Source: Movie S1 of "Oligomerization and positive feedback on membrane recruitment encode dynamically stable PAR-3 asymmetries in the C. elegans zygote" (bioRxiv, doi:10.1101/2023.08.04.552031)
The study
The authors combine near-TIRF and single-molecule imaging, genetic perturbation and modelling to study how the polarity protein PAR-3, which forms oligomers at the cell membrane, is distributed in the one-cell embryo. Polarization has two phases: establishment (interphase), when a sperm-derived cue acts, and maintenance (mitosis).

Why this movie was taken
It is the basic time-lapse description of PAR-3 through both phases. Three embryos, imaged under identical conditions, are shown side by side: left, from a par-1/+ heterozygous mother (control); middle, from a par-1/par-1 homozygous mutant mother, lacking functional PAR-1, a kinase that phosphorylates PAR-3; right, spd-5(RNAi), lacking a functional sperm cue. Greyscale shows endogenously tagged PAR-3 (GFP) at the cell surface; the paper treats detected bright spots as PAR-3 oligomers. The clock is in seconds relative to the onset of maintenance phase (0), from -510 to 447 s, with frames about 3 s apart; playback is 90 times real time. No scale bar is visible, and the panels do not label which end is anterior.

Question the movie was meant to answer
How do the brightness, number and position of PAR-3 spots change over time in each of the three embryos?

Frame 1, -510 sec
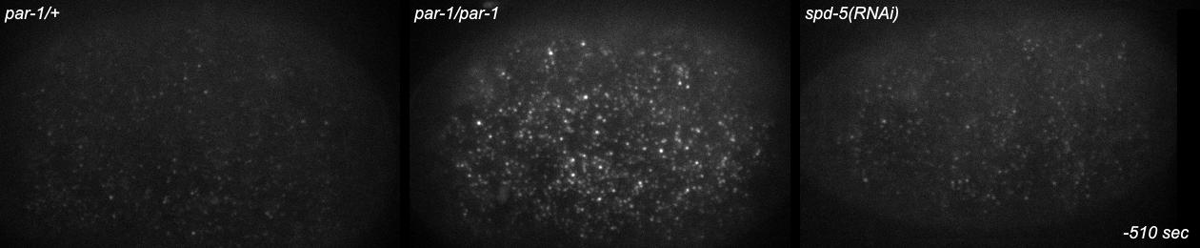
The PAR network sets the head-to-tail axis of this one-cell embryo, and PAR-3 is its anterior scaffold: it binds the plasma membrane, self-associates into oligomers and helps recruit PAR-6 and the kinase PKC-3. From other work, the sperm centrosome, whose maturation needs SPD-5, locally weakens actomyosin contractility, and the resulting cortical flow carries PAR-3 clusters toward the future anterior. PAR-1, which becomes enriched posteriorly, phosphorylates PAR-3 and opposes its oligomerization and membrane association. The three embryos therefore test what PAR-3 does with cue and kinase, without functional PAR-1, and without a functional cue.

At -510 s, early in or just before establishment, PAR-3 is already on the membrane in all three, scattered across the visible cortex with no clear polar cap. The control carries only sparse, dim spots, so its oligomers are probably few and small. The spd-5(RNAi) embryo has somewhat more visible spots, still faint. The par-1 mutant is strikingly different, its cortex crowded with much brighter spots under identical imaging. This suggests that PAR-1 already limits PAR-3 assembly or membrane accumulation before obvious asymmetry, although one embryo per condition cannot exclude differences in exact stage or PAR-3 level.

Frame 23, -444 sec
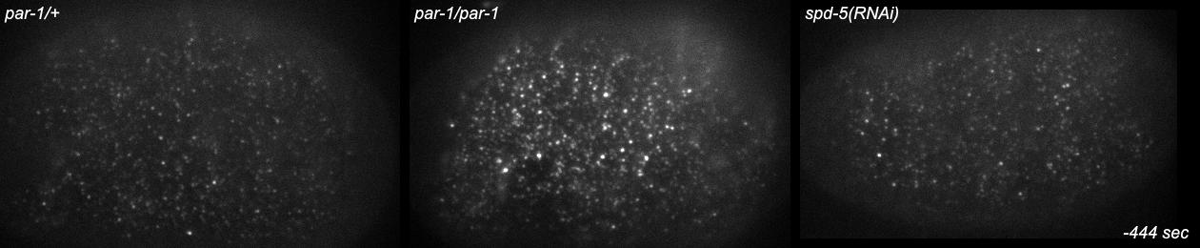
Establishment-phase cortical flow is now visibly under way in the par-1 mutant. Individual bright PAR-3 spots travel together toward one end, most steadily from about -477 s, covering roughly a tenth of the embryo's length in 30 s. The opposite end, presumably the posterior, is becoming sparse, while the crowded region is tightening and its brightest spots stand out more. Shared movement points to transport by the contracting actomyosin cortex, and it does not need functional PAR-1. Growth of oligomers by adding or retaining subunits, or merging of neighbours, could explain the brighter spots; gathering alone would raise density rather than spot brightness.

PAR-3 is also assembling in the other two embryos: spots become more numerous and brighter in the control, and modestly brighter in spd-5(RNAi). Neither shows a clear cap yet. The rise without a functional sperm cue suggests that assembly depends partly on cell-cycle state, separately from directional transport.

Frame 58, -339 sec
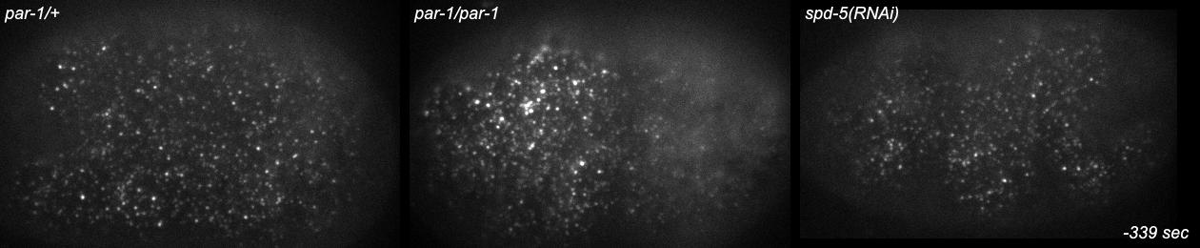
In the par-1 mutant, cortical flow has swept most PAR-3 into the presumed anterior. The clearing front advances by more than a tenth of the embryo's length up to about -396 s, then more slowly to mid-embryo by -339 s, leaving the posterior with few, faint spots. Without functional PAR-1, transport can therefore still build a strong asymmetry at this stage. Inside the cap, neighbouring oligomers are drawn into tight groups, most obviously from about -375 s, probably by local actomyosin contractions. Crowding brings spots together, but whether they fuse or merely overlap optically is unclear.

The control has started directional flow too. From about -400 s the spots in its posterior half move together anteriorly, briefly at up to a tenth of the embryo's length per 30 s around -360 s, while the anterior half barely moves. New spots keep appearing and brightening, so PAR-3 still covers most of the visible cortex and no cleared pole shows yet. The control polarizes later than the mutant, but with one embryo each the delay cannot be attributed to PAR-1.

In spd-5(RNAi), PAR-3 gathers into several patches separated by sparse cortex, without moving to one end. This fits local contractility without a cue to orient it, although membrane folding away from the near-TIRF field could deepen the gaps.

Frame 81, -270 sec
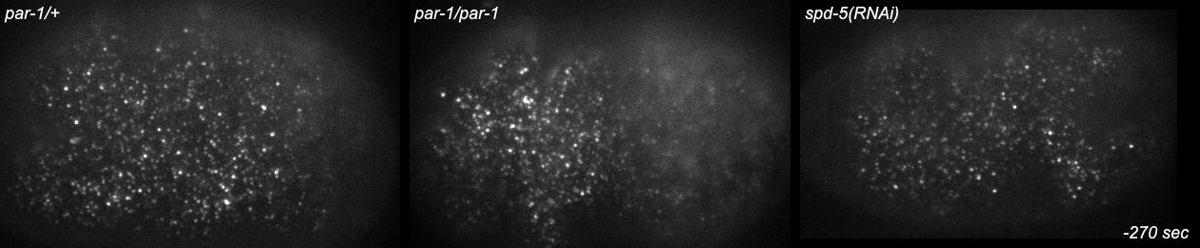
The control embryo is now starting to clear its posterior. Its PAR-3 spots keep growing brighter and denser, while the end matching the mutant's cleared side loses spots and the margin of the populated cortex retreats inward by somewhat under a tenth of the embryo's length, mainly after about -306 s. Spots in the posterior half continue to move together toward the anterior, so cortical flow is the likely cause, though most of the visible cortex is still covered.

In the par-1 mutant, the boundary now sits near mid-embryo and barely advances, yet the cortex behind it is still flowing. The sparse, faint spots in the cleared posterior keep streaming anteriorly, at roughly a tenth of the embryo's length per 30 s. The boundary is therefore probably a balance between delivery by flow and compaction or turnover in the cap, rather than a sign that transport has stopped. The cap also keeps deforming: one tight group of oligomers compacts into a brighter knot by about -315 s while others loosen, and by -270 s a spot-poor notch cuts into the cap's edge, probably membrane folding inward under cortical tension.

In spd-5(RNAi), the patches prove transient: two merge into a continuous field by about -306 s, while the third stays partly separate. PAR-3 is being rearranged locally, without accumulating at one end.

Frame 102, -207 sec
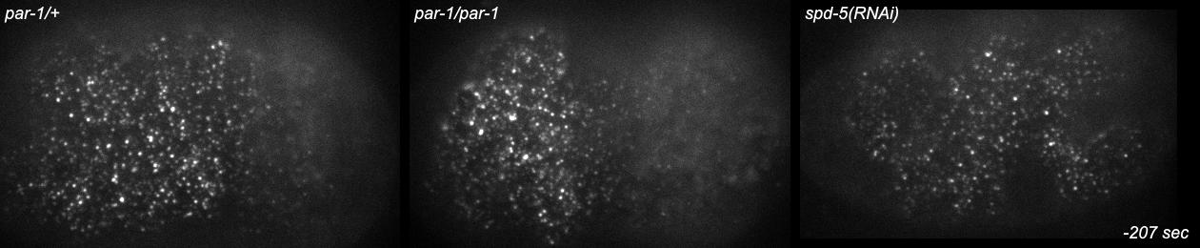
The control embryo now clearly polarizes. Its PAR-3 oligomers withdraw from the presumed posterior, and the dense field's margin retreats steadily across the interval by roughly a tenth of the embryo's length. Bright spots crowd behind this front while only sparse, faint ones remain beyond it, as expected if cortical flow carries oligomers that stay bound long enough to travel. In other work, stable membrane association, rather than stronger grip on the cortex, explains why oligomeric PAR-3 segregates so well (PMC10238861).

The par-1 mutant is still compacting its cap: the bright-spot boundary shifts slightly anteriorward. Inside, the tight knot loosens into separate spots by about -249 s. Spots clustering and then separating suggests that contractions can gather oligomers without permanently fusing them. Blurred signal at the cap's notch persists until about -228 s and then fades, consistent with a transient membrane fold.

In spd-5(RNAi), the gaps between patches reopen, most deeply by -207 s, yet PAR-3 still favours neither end. Local contractility probably rearranges it without a consistent direction.

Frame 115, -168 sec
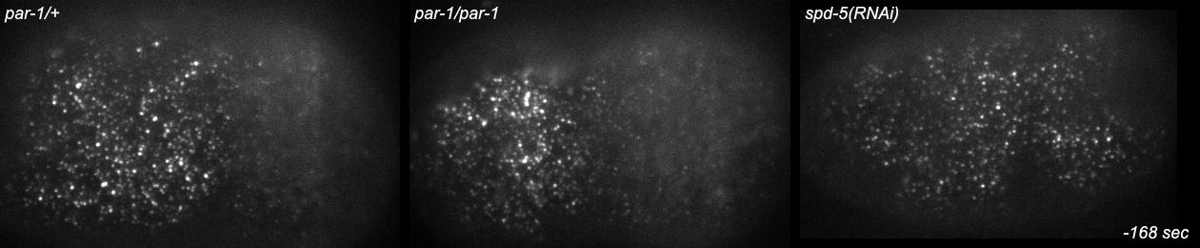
Cortical tension is reshaping the par-1 mutant's anterior cap sideways rather than driving its boundary much farther along the axis. Between about -180 and -168 s, one flank loses its PAR-3 spots from view as blurred signal appears beside it. This is probably membrane folding inward, out of the near-TIRF layer, rather than oligomers dissolving. Just inside that flank, bright spots line up in a tight row by -174 s and become hard to resolve by -168 s, consistent with local contraction drawing existing oligomers together; this need not mean that any have grown. The presumed posterior still has only faint spots.

The control cortex continues clearing at nearly its earlier pace, its dense field retreating by a further twentieth or so of the embryo's length, so anterior-directed flow is still under way. A small cluster behind its margin tightens around -186 to -174 s and then loosens, so local clustering is reversible here too.

In spd-5(RNAi), gaps between patches partly refill and the field becomes more continuous, still favouring neither end. PAR-3 is assembled and mobile there, but lacks a consistent direction.

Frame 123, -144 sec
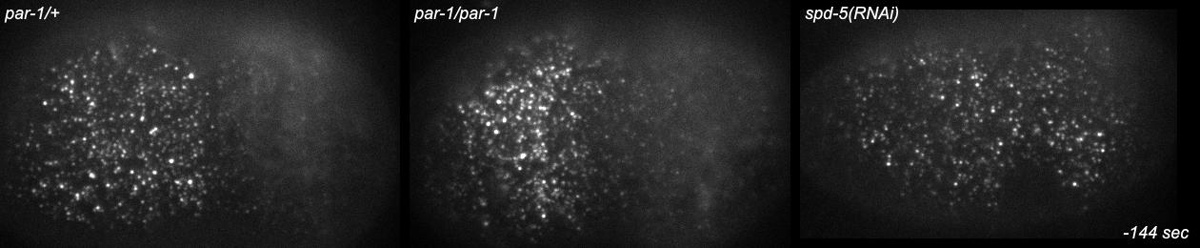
The par-1 mutant's anterior cap springs back from its sideways squeeze. From about -159 s, blurred PAR-3 signal along the indented flank gives way to sharp spots, and the populated cortex spreads outward there through -144 s. This supports the earlier reading that membrane had folded away and then returned to the near-TIRF layer. The tight row of oligomers briefly looks like one continuous bar at -165 s, then resolves into separate spots by -159 s, so local contraction gathered neighbours without permanently fusing most of them. Bright spots on the anterior side also drift slightly toward mid-embryo while the extreme anterior thins, probably a local tug within the contractile cortex. The posterior remains nearly free of bright spots.

The control's dense field continues its modest anterior retreat and gains a cleaner margin, so its distribution approaches the mutant's even with functional PAR-1.

In spd-5(RNAi), the patches join across mid-cortex while one lateral notch persists. PAR-3 still shows no consistent polar bias.

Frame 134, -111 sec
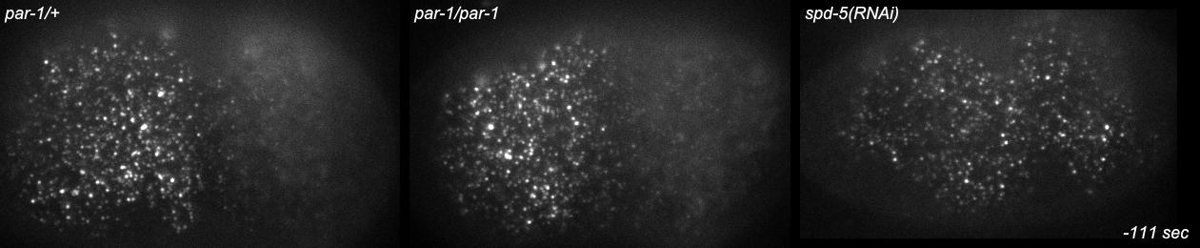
The par-1 mutant's cap goes through another pulse of local contraction and then relaxes, which redistributes PAR-3 without moving its mid-embryo boundary. By about -138 to -132 s, oligomers gather into a bent row at the edge of a dense cluster. From -126 s the row breaks into separate spots, and by -111 s the cap is more evenly populated, again reaching toward the extreme anterior that had thinned. One large spot and a nearby close pair stay recognizable throughout. At least some oligomers therefore outlast a roughly 30 s pulse, and the cap's fading crowded glow need not mean disassembly.

In the control, PAR-3 becomes denser behind a margin that retreats only slightly, and a small indentation opens along one flank, probably from local contraction or folding.

In spd-5(RNAi), a cleft deepens opposite the persistent notch, leaving two lobes joined by a narrower bridge. PAR-3 is still reshuffled locally, with no sustained polar direction.

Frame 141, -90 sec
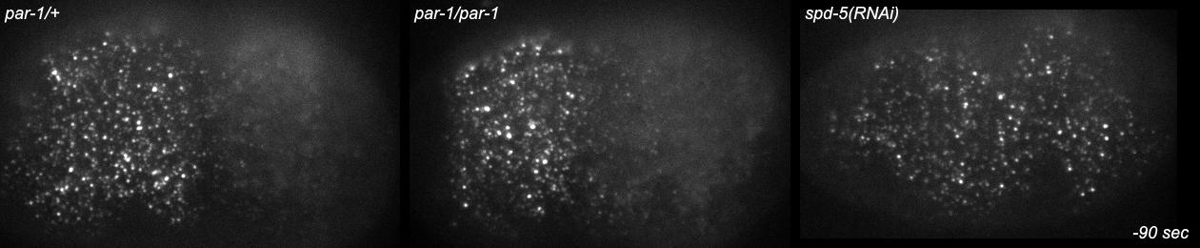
The par-1 mutant's cortex is turning around the embryo's long axis rather than moving along it. The large oligomer and the close pair nearer mid-embryo both move toward the previously slanted flank, by roughly a tenth of the embryo's width, while their axial positions change little. That flank fills out and rounds as blurred signal collects along it. The faint spots of the posterior move the same way at about the same speed, so this is not only the cap relaxing from its squeeze. The chiral flow known during polarization turns the two halves in opposite directions (PMC4269833), so turning of the whole cortex or rolling of the embryo fits better. The tight cluster deeper in the cap loosens into separate spots by -90 s, another reversible gathering, and the posterior still lacks bright spots.

The control's margin barely moves, so axial clearing has nearly paused; a small anterior cluster tightens by about -96 s and persists.

In spd-5(RNAi), both clefts persist, with bright spots gathered beside the bridge between the lobes. PAR-3 remains abundant without polar bias, so its assembly still does not require a functional cue.

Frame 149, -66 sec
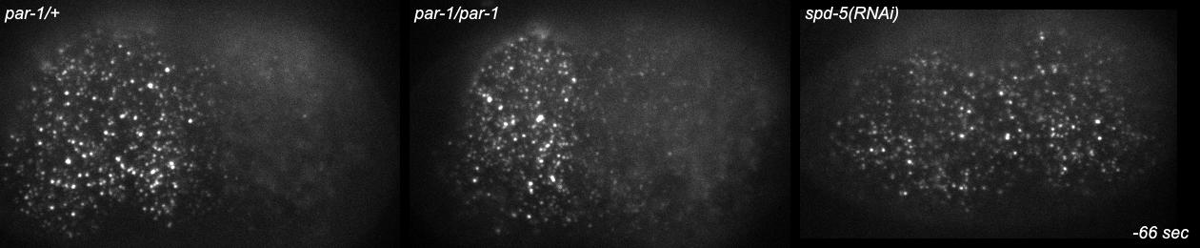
The par-1 mutant's anterior cap finishes its sideways drift and contracts locally. The large oligomer moves a little farther around the circumference until about -78 s, then stalls, so the movement was a finite pulse. Meanwhile several bright PAR-3 spots converge near the cap's middle, forming a chain by -81 s and a compact, very bright knot by -78 s. Unlike earlier gatherings, it has not loosened by -66 s, so fusion is possible, but overlap of tightly packed oligomers would look the same. The extreme anterior thins, most clearly on the flank that had just filled out, while the mid-embryo boundary barely moves, again suggesting a tug within the cap.

In the control, the anterior cluster that had persisted at -90 s disperses or folds from view, leaving blurred signal, and the notch in the opposite flank deepens. Its posterior margin holds.

In spd-5(RNAi), the two lobes broadly rejoin as both clefts fill, from about -78 s. PAR-3 still favours neither end, so these gaps are reversible rearrangements rather than stable domains.

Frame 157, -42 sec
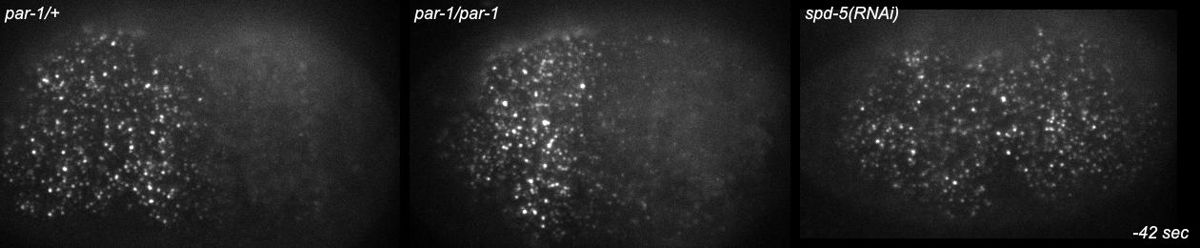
The control's PAR-3 cap holds its place and most of its oligomers, with only a modest dip among the very brightest. One large oligomer that can be followed throughout barely moves and looks dimmer, mainly after about -51 s. Counts of moderately bright spots fall only slightly, so this could be fluctuation, small focus changes or an early loss of subunits; the interval alone cannot establish that oligomers are shrinking. The posterior margin holds, and the flank notch partly refills.

The par-1 mutant keeps very bright spots throughout. Its compact knot loosens from about -57 s into a chain of separate spots, making wholesale fusion unlikely. Much of the cap then shifts slightly toward mid-embryo, where bright oligomers collect in a circumferential band, while the extreme anterior stays thin and one flank flattens beside blurred signal, probably another contraction with folding.

In spd-5(RNAi), the opposing clefts partly reopen, but PAR-3 assembly continues: spots become somewhat more numerous by -42 s, without polar bias.

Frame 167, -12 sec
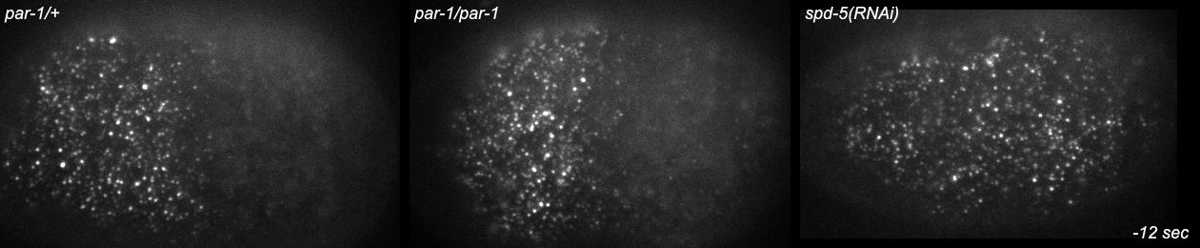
The par-1 mutant's anterior cap relaxes from its circumferential squeeze and redistributes PAR-3 without clearing more cortex. The narrow band of bright oligomers broadens toward the thinned anterior by -12 s, while the mid-embryo boundary holds. Two large oligomers stay recognizable for most of the interval, drifting together around the circumference after about -33 s, as expected if the same cortical sheet carries them. By -12 s one is dimmer and the other sits in an arc of separate spots, another local gathering. Slightly fewer spots are very bright, too small a change to call shrinkage.

The control's number of bright oligomers hardly changes, and the large oligomer that had dimmed is bright again by -18 s, so steady loss of subunits is not yet evident. Its cap looks thinner along one flank while its posterior margin stays put.

In spd-5(RNAi), oligomers line up along one notch by about -18 s, then that notch and the opposite cleft largely fill. Bright spots also become about a third more numerous, probably from both continued assembly and membrane returning to view. PAR-3 again forms one continuous field without clear polar bias.

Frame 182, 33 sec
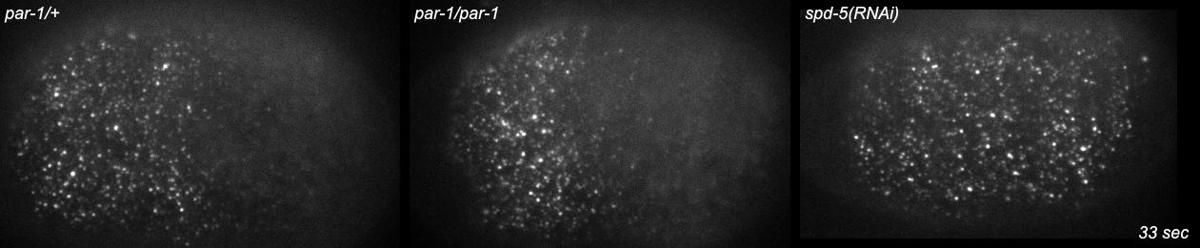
All three zygotes cross into maintenance phase (0 s), and PAR-3 oligomers begin to dim in the control while staying on the membrane. From about 15 s the control's very brightest spots drop to roughly half, though its fainter ones remain and its posterior margin holds as the thinned flank partly refills. PAR-3 asymmetry therefore does not collapse at the transition. Loss of subunits as mitosis starts is the likely cause; other work shows that the mitotic kinase PLK-1 phosphorylates PAR-3 and disperses its clusters (PMC7859328).

The cortex also calms, most clearly in spd-5(RNAi): the notch and cleft that kept reopening finish smoothing out, and by 33 s PAR-3 covers a rounded, fairly even field with no polar bias. This probably reflects fading of the large actomyosin contractions, which in wild-type zygotes weaken as pseudocleavage relaxes. Its spots do not dim; they are as numerous and bright as at any time so far.

The par-1 mutant still gathers oligomers locally. Bright spots form a slanted row by about 3 to 18 s, which loosens by 33 s. Its brightest spots are slightly fewer, a first hint of shrinkage much weaker than in the control.

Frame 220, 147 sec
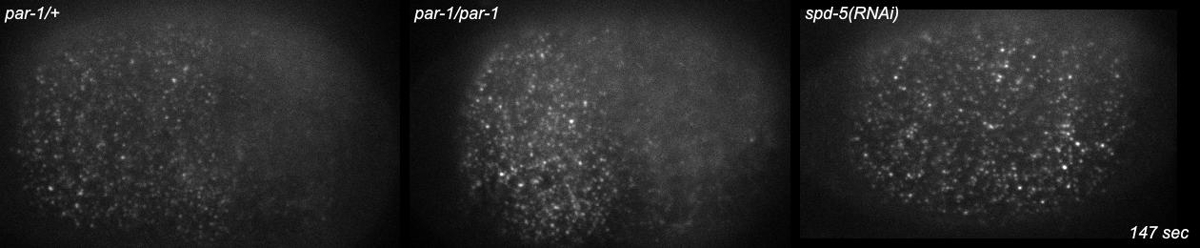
PAR-3 oligomers are now clearly shrinking as the zygotes proceed through maintenance phase, first and most strongly in the control. Its bright spots fall to about a third of their number at 33 s, and the very bright ones nearly vanish, leaving many faint ones in the anterior while the posterior stays sparse. The margin eases posteriorward by about a twentieth of the embryo's length, as if cortical tension has relaxed. PAR-3 asymmetry therefore persists despite net loss of subunits.

The par-1 mutant also loses many of its brightest spots, but more slowly, and keeps most of its moderately bright ones at 147 s. PAR-1 is thus not strictly required for the decline, though it may hasten it. The mutant's whole visible cortex also turns around the long axis, by about a fifth of the embryo's length, fastest around 90 to 120 s. This brings in cortex whose PAR-3 margin lies farther posterior, so the cap looks skewed without real invasion of the posterior.

In spd-5(RNAi), the decline is delayed rather than simply modest: spots stay bright and widespread until about 100 to 120 s, then the brightest fall quickly, to less than half by 147 s. Loss of SPD-5 could slow mitotic progression, or the clocks may not align exactly. Bleaching may contribute, but it would not readily give three different onsets.

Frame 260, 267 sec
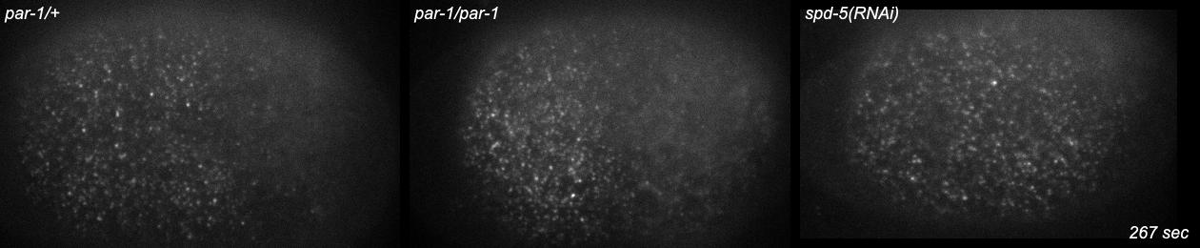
PAR-3 oligomers continue to shrink through mid-maintenance phase in the par-1 mutant and spd-5(RNAi), while the control appears to reach a floor and partly rebound. Control spots are faintest around 186 to 207 s; by 267 s a few distinctly brighter ones stand out again in the anterior. Bleaching alone cannot produce such a rise, so subunits may be regained as inhibition weakens, although better focus could contribute.

The par-1 mutant loses most of the very bright spots it still had at 147 s, leaving a dense cap of mostly small ones with only an occasional bright one. Its boundary stays near mid-embryo and the posterior remains sparse. Asymmetry thus persists here without functional PAR-1, perhaps because cortical displacement is now slight, or because other feedback retains PAR-3.

In spd-5(RNAi), the brightest spots also fade, mainly by about 186 s, but many dim ones remain spread across the cortex. Oligomer shrinkage therefore does not require a functional sperm cue, which fits cell-cycle control.

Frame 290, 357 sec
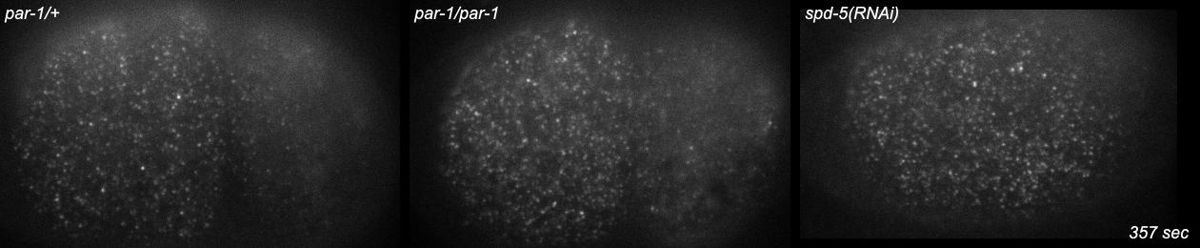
The control and par-1 mutant zygotes appear to be starting cytokinesis. By 357 s, both have a narrow dark groove crossing mid-embryo beside the PAR-3 boundary, with a rounded lobe on each side, as expected if a furrow draws membrane out of the near-TIRF layer. The control's PAR-3 stays almost wholly anterior, so the coming division should give most of it to the anterior daughter. Its spots become somewhat more distinct, and one large oligomer near the margin can probably be followed from about 297 s, consistent with the tentative rebound.

In the par-1 mutant, the crowded cap spreads and becomes more even, mainly after about 297 s, and its margin advances modestly posteriorward. Faint spots also become more visible in the posterior, so exclusion may be weakening without PAR-1. Broader cortical contact or cytokinetic flow could contribute.

The spd-5(RNAi) zygote shows no comparable groove, and its many spots remain spread without polar bias. Shrinkage has largely levelled off there, with a few brighter spots by 357 s.

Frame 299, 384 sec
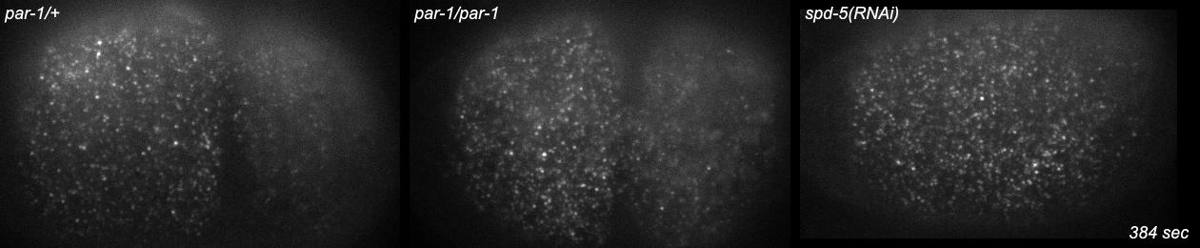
As cytokinesis proceeds, the par-1 mutant's whole visible cortex rotates around the long axis. From about 357 s the spots of both lobes sweep together toward one flank, covering about a fifth of the embryo's length by 384 s, fastest near 363 to 369 s. The control's anterior cortex also moves around the circumference, more slowly and toward the opposite flank as displayed; since panels may have been mirrored, handedness cannot be judged. Rotational flow around the time the contractile ring forms is known in compressed zygotes, where it depends on astral microtubules and RhoA-driven actomyosin (PMC6803361), and it probably explains this movement.

The furrow partitions PAR-3 meanwhile. In both embryos the dark groove becomes darker and straighter, probably as membrane is drawn out of the near-TIRF layer. The control keeps most of its oligomers anterior, with several bright ones on its anterior flank from about 378 s. Rotation may have carried some of these into view, so they support the rebound only weakly. In the mutant, dense PAR-3 ends at the groove, yet small discrete spots are clearer in its posterior than in the control's, supporting weakened exclusion without functional PAR-1.

The spd-5(RNAi) zygote shows neither furrow nor rotation. Its spots become clearly more numerous and brighter by 384 s, the bright ones by more than a third, so PAR-3 is reassembling there, without polar bias.

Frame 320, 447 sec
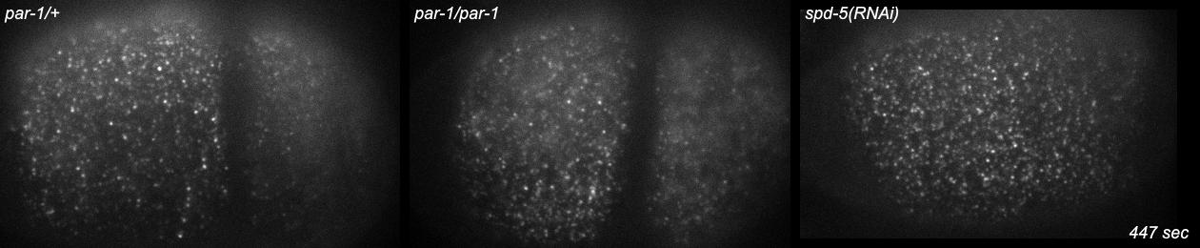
Cytokinesis now divides the visible cortex of the control and par-1 mutant into two domains, though the frames cannot show whether abscission is complete. The mutant's rotation around its long axis continues to about 402 s and then slows sharply, so it accompanies early furrowing rather than the whole division. Its furrow deepens unevenly: spots still bridge one flank at about 405 s, but the groove clears across the visible width by 426 s and then widens. Dense PAR-3 stays anterior, while the posterior keeps a haze and small spots, so without functional PAR-1 partitioning is strongly biased but leaky.

In the control, bright oligomers become more numerous across the anterior even after cortical movement has slowed, and by 447 s several form a file beside the furrow, probably gathered by cytokinetic flow or membrane folding. Faint spots also appear just posterior to the groove, so exclusion is not absolute here either. The rebound gains support, though closer contact could contribute.

The spd-5(RNAi) zygote still shows no furrow or rotation, and its widespread spots sharpen and brighten further by 447 s. Late reassembly therefore probably does not need a functional sperm cue; directional placement apparently does.

